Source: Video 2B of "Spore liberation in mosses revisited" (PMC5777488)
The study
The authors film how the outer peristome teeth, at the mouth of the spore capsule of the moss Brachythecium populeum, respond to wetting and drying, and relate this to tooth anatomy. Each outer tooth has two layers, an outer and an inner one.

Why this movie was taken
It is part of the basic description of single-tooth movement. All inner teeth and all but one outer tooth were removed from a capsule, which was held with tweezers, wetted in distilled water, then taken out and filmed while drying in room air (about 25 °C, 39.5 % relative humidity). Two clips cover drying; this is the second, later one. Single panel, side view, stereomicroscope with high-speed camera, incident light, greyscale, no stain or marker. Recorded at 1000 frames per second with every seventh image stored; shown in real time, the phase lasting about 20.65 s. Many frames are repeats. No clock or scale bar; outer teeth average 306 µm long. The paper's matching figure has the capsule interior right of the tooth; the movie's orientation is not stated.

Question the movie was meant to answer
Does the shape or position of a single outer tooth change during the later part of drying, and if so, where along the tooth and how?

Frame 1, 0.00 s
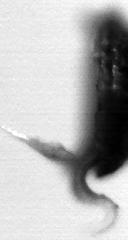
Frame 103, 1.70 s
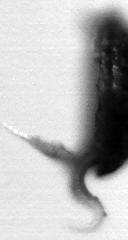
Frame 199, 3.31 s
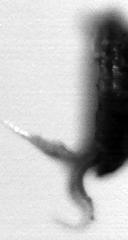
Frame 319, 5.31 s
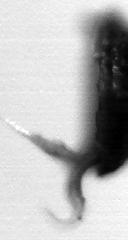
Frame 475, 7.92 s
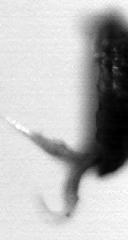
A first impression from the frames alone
Late drying reverses the opening by distributed unbending while the rim attachment stays nearly fixed. Seen: the arch that is concave toward the outer capsule wall flattens. The tooth beyond it turns about 110° from behind the rim to obliquely in front of it, with displacement building up along the length. Background and earlier clip: drying had first opened the tooth. Inference: one drying episode drives two opposite movements, so a bilayer with a single fixed balance of shrinkage is not enough. Either the layers dry at different times, or their relative shrinkage or stiffness changes with moisture. The movie cannot choose between these.

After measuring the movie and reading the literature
Drying moss tooth swings back as base straightens
While it dries, a moss capsule tooth that first flicked outward swings back by about 100 degrees as its lower part straightens; the source paper already films, plots and explains this.

The test that would decide the cause, very slow stepped drying, cannot be run from these files, and one result in the paper runs against the favoured cause: isolated inner layers shrink faster at first, whereas an outward flick needs the outer layer to lead at the base. The mechanism below is therefore inferred, not seen.

What is seen is a two-stroke movement. In the first drying clip the tooth opens, flicks outward and ends arched toward the outer capsule wall. In this clip the arch straightens and the tooth swings back to stand in front of the mouth with a hooked tip. The capsule moves by no more than 0.35 px, while a dark dot on the tooth travels 67 px and the rim-to-dot line turns 98°. The margin below the bump turns 85-114°, depending on threshold. Motion slows smoothly.

The attachment stays nearly fixed, as the reader said. The unbending is spread along the lower tooth but weighted to the base: 55-72 % of it falls in the first 8 of 20 px. A synthetic tooth measured the same way gives 38-46 % for uniform unbending and 73-87 % for basal-only. The basal part also completes more of its turn early than the part farther out, at 4 of 4 thresholds, though full completion by 6 s failed at one. This is one tooth and an edge measurement.

The reversal repeats in a second capsule: 7 of 7 legible near-side teeth splay outward and then stand up again. I make no wider claim than this species.

A two-layer tooth that dries uniformly with one fixed balance of shrinkage would not reverse, so the reader's inference is sound. It is also the authors' own. They trace this phase in Figures 3B and 4, call it re-straightening of the basal section, and ascribe it to layers shrinking at different speeds with a tip-to-base gradient. Their held-humidity pictures show no outward arch at 0 of 11 levels, which favours a transient, but the steps seem to run from dry to wet. A moisture-dependent balance stays open.

The nearest other paper opened, PMC11282784, restates the oscillation and does not time it. What remains is a small detail of timing in one tooth. Anyone reusing the clips should note a second strand in Video 2A and an extra arm in Video 2B, unmentioned in the text.

Verdict: real, well reasoned, and already reported, plotted and explained in the source paper.

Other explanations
(1) Moisture-dependent shrinkage or stiffness balance: not excluded. Against: no outward arch at 0 of 11 humidities. For: only coarse, apparently ascending steps, so a narrow or drying-only state could be missed. About 25 %. 
(2) Articulation at the insertion as the main bending site: it stains differently from the tooth and is two-layered (seen in Fig. 10). For: base-weighted unbending and near-circular dot path. Against: 28-45 % of the unbending lies farther out and the real fraction is below the basal-only synthetic range. A question of site rather than cause; about 20 % as the main site. 
(3) Capsule movement or camera drift: excluded as the cause. 
(4) Retreating meniscus: no liquid bridge visible at the tooth in this clip, while water films are plain early in Video 2A. A thin residual film is untested; about 10 %. 
(5) Twist or viewing angle: some out-of-plane motion is possible because parts go out of focus; it was not measured, and is unlikely to make a smooth 98° swing (inference).

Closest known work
PMC5777488 (source, opened): same movement, same reversal, same two-speed explanation; the only thing left over is a per-position timing of the unbending, measured here on one tooth. It credits Steinbrinck 1897 and Ingold 1959 with the differential-velocity idea (originals not opened). PMC11282784 (opened, passages): nearest other paper; restates the outward oscillation of Brachytheciaceae and compares layer ultrastructure in three other mosses, wet and dry states rather than time course. PMC6303758 (opened, passages): humidity thresholds for opening and closing; no tooth tracking in the passages read. PMC10656297 (opened, passages): telescopic peristome of Regmatodon, cites Steinbrinck's oscillatory class. PMC11313876 and PMC12498252 (pine cones; search openings only).

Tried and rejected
Capsule drift: rejected. Rigid rotation with no shape change: rejected, as arch turning falls from ~125° to ~31° and the chord lengthens. My first statement that three-quarters of the unbending is basal was too strong: the four-threshold range is 55-72 %. Uniform unbending: disfavoured, since the same measurement on a uniform synthetic tooth gives 38-46 %; basal-only also disfavoured (73-87 %). The synthetic tooth has one simplified shape and blur, so it is a guide only. 'Base complete by 6 s' failed at one of four thresholds. The bump-to-dot segment angle was not used because the bump detector shifts. Five literature searches beyond the source found no closer paper.

